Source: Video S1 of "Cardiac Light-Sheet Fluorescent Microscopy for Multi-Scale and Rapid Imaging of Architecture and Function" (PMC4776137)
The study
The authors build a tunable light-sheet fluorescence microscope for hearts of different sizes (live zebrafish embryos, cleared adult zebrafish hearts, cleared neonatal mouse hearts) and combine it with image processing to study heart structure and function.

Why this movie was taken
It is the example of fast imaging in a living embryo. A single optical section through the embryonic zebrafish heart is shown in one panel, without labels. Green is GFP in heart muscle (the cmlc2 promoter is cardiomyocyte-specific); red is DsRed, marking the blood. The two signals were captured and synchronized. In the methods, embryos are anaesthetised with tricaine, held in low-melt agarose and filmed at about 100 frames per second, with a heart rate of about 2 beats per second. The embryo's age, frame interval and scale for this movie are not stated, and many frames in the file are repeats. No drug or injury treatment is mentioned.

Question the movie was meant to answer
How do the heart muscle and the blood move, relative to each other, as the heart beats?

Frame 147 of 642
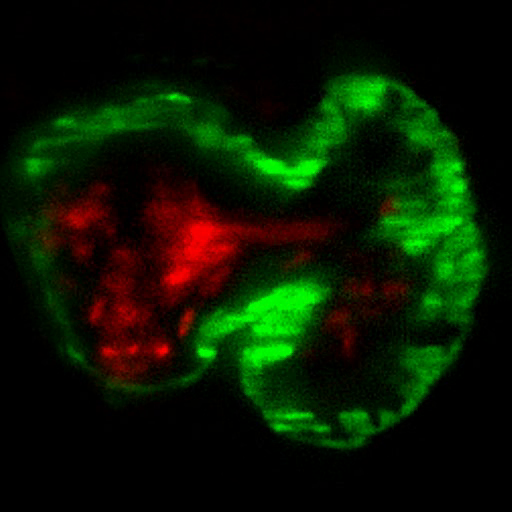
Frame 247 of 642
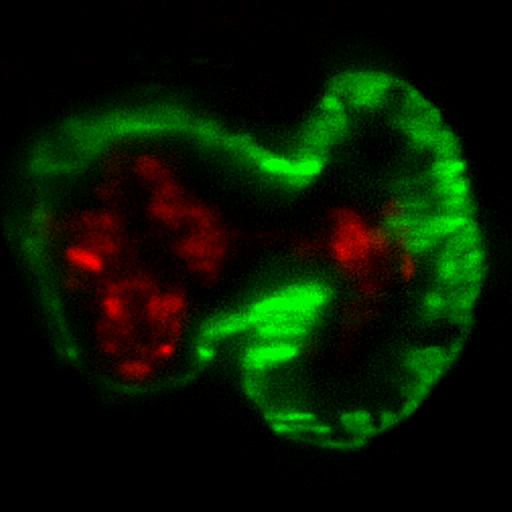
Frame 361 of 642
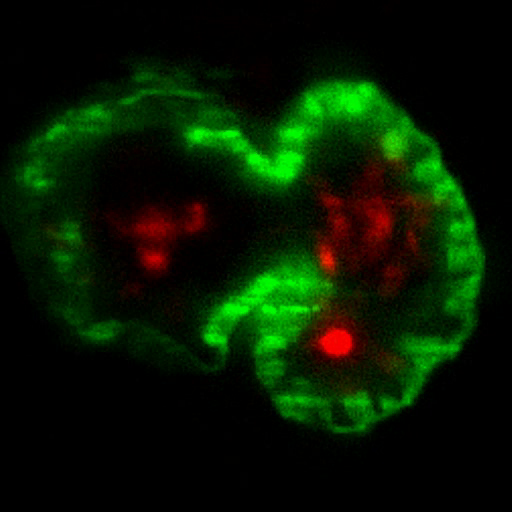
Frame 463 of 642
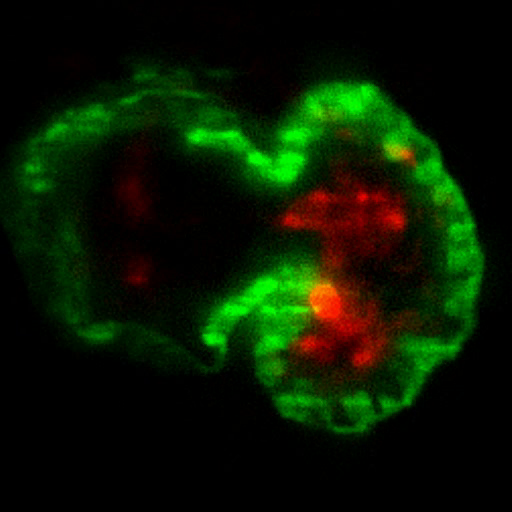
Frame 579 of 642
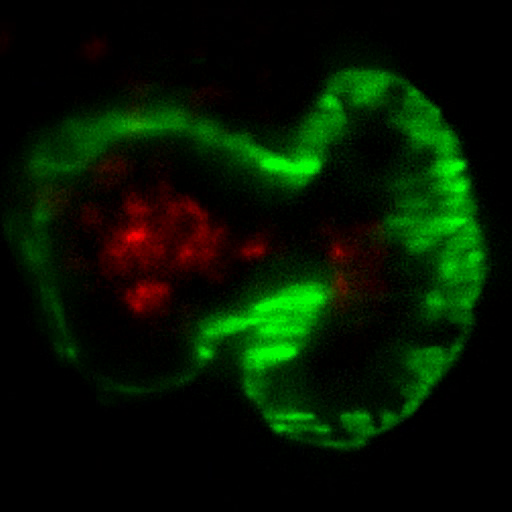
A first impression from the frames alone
The atrioventricular junction shuttles like a piston inside a heart of nearly constant length. Seen in the GFP signal alone: the canal roof sits furthest toward the ventricle when the atrium is largest (frames 247, 476, 579). It sits furthest toward the atrium when the ventricle is widest (frames 458, 531). By eye, the excursion is roughly an eighth of the heart's length. The far ends of the atrium and ventricle stay almost in place, and the opposite lip travels less. Established: in mature mammalian hearts, ventricular contraction moves the atrioventricular plane and helps refill the atria. Inference: this embryonic heart may already couple its chambers this way, so ventricular shortening enlarges the atrium as it ejects, with surrounding tissue or pericardium holding total length steady. The muscle-blood timing drift does not affect this reading. The notes describe the canal opening and closing but not this lengthwise travel.

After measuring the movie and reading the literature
Fish heart's middle swings while ends barely move
In one beating zebrafish embryo heart, seen in a single slice, the muscle roof between the two chambers swings about an eighth of the heart's length in every beat while the outer ends move about a fifth as far, but it tilts like a hinge and its movement accounts for only part of how the upper chamber refills.

The cause proposed by the first reader cannot be tested here: it needs 3D tracking of the same canal cells and a heart with weakened ventricular contraction, and neither exists in these files. What can be tested is the motion, and it is there.

In this one heart and one section, the muscle roof of the atrioventricular canal swings 57.1 ± 3.5 px per beat, about 12% of heart length; the ventricular end moves 12.2 px and the atrial end 9.5 px. In 23 of 23 beats the roof moved more than three times as far as either end. The outline changes area by only 8%, although summed lumen area changes by 16-27%. Three points in the roof muscle move 43-48 px, so the notch is not merely sliding along the wall in this plane. The roof moves about 1.9 times as far as the lip, so the junction tilts more than it slides as a flat piston.

The interpretation holds only in part. In 22 of 22 testable beats the roof moved toward the ventricle as the ventricle shrank, and by the end of that phase the atrial lumen had made 62-76% of its gain. That fits ventricle-led filling. Four measurements go against it as the whole story. In 22 of 22 beats the atrial lumen went on growing while the roof was nearly still. In 18 of 22 the roof moved further ventricle-ward while the ventricle was re-expanding. The atrial outline away from the junction also grew during ventricular shrinkage in 19 of 22. Only 25-34% of total atrial lumen gain lies in the strip the junction sweeps. Venous inflow or atrial recoil would explain these, and may explain everything.

Other movies agree without settling the matter. In S2 and S3 the contact wall moves 37-40 px against 7-14 px for the ends, in a section that does not visibly cut the canal. S4 and Fig. S5 show the border shifting in depth. Out-of-plane twist remains the main weakness.

The source paper measures ventricular strain and volume and shows the border shift in Fig. S5 only as a synchronization check. AV-plane travel and the constant-volume heart are established in adult humans. In zebrafish, canal cells have been tracked in 3D and high wall velocity near the canal reported. What is left is a modest addition: the size of the swing against both ends, and two phases of atrial filling, with the junction moving and then still.

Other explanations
1. Passive volume exchange: atrial filling by venous inflow or recoil, the junction following whichever chamber is fuller. FOR: filling with a still roof in 22 of 22 beats; late shift during ventricular re-expansion in 18 of 22. AGAINST: the main sweep accompanies ventricular shrinkage in 22 of 22, which does not exclude it. About 50%; it differs from ventricular pull only in cause and is compatible with the descriptive claim.
2. Tissue passing through the section (twist or out-of-plane motion). FOR: single plane; atrial wall changes thickness and brightness; two flow tracks failed. AGAINST: three roof points move together; border shifts in S4 and in four z planes of Fig. S5. About 15% as main cause; partial contribution likely.
3. Ventricular shoulder bulging over the notch so that the notch slides along the wall. FOR: top of ventricle moves 36 px in x and 43 in y; roof moves about 1.9 times the lip. AGAINST: roof muscle itself tracked 43-48 px. About 20% as a major contributor.
4. Drift, stage motion or splicing. AGAINST: ends move only 9-12 px, 23 of 23 beats repeat, repeats removed. Under 2%.

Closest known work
Nearest in mechanism: PMC11267188 (opened), review: constant-volume four-chambered heart; AV-plane descent in systole enlarges the atrium. The same idea, in mature human hearts. PMC5330030 (opened): adult human MRI, AV plane 'as a piston pump', 60% (left) and 80% (right) of stroke volume.
Nearest in animal: PMC8284633 (opened): zebrafish 3-5 dpf, same labels; wall velocity rises toward apex and AV canal; no junction-versus-ends test in passages read. PMC10283270 (opened): tracks representative atrial, ventricular and AV-canal cells in 3D at 3 and 7 dpf, so canal displacement itself is known; atrial cell moved most; no fixed-end or filling reading in passages read.
Others: PMC8221393 (opened): atrial, ventricular and total intracardiac volume, total oscillating at 4 dpf. PMC3751826 (opened): zebrafish flow and shear; AV canal oscillates moderately at 20-30 hpf. PMC6889516 (opened): HH25 chick motion and flow. PMC4328963 (abstract only): hydraulic piston, human.
Left as new: per-beat size of the swing against both ends in an embryonic fish heart, and the timing of atrial filling with the roof moving and then still.

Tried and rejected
Areas split at the moving junction correlate +0.93 and -0.91 with roof position but are partly circular; fixed strips gave lumen r = +0.90 and -0.82, outline +0.74 and -0.64. The first report's statement that the atrial outline stays almost flat during ventricular shrinkage was weakened by the beat count (growth in 19 of 22) and is withdrawn in that form. 'Roof moves twice as far as lip' holds in only 6 of 23 beats; changed to about 1.9 times. First mask failed in frames 247 and 579. Half-maximum atrial wall position rejected (jumps between surfaces). Two unclosed flow tracks dropped. Red channel not used. Ten searches found no report of embryonic zebrafish AV-plane travel; limited to open-access titles and abstracts.

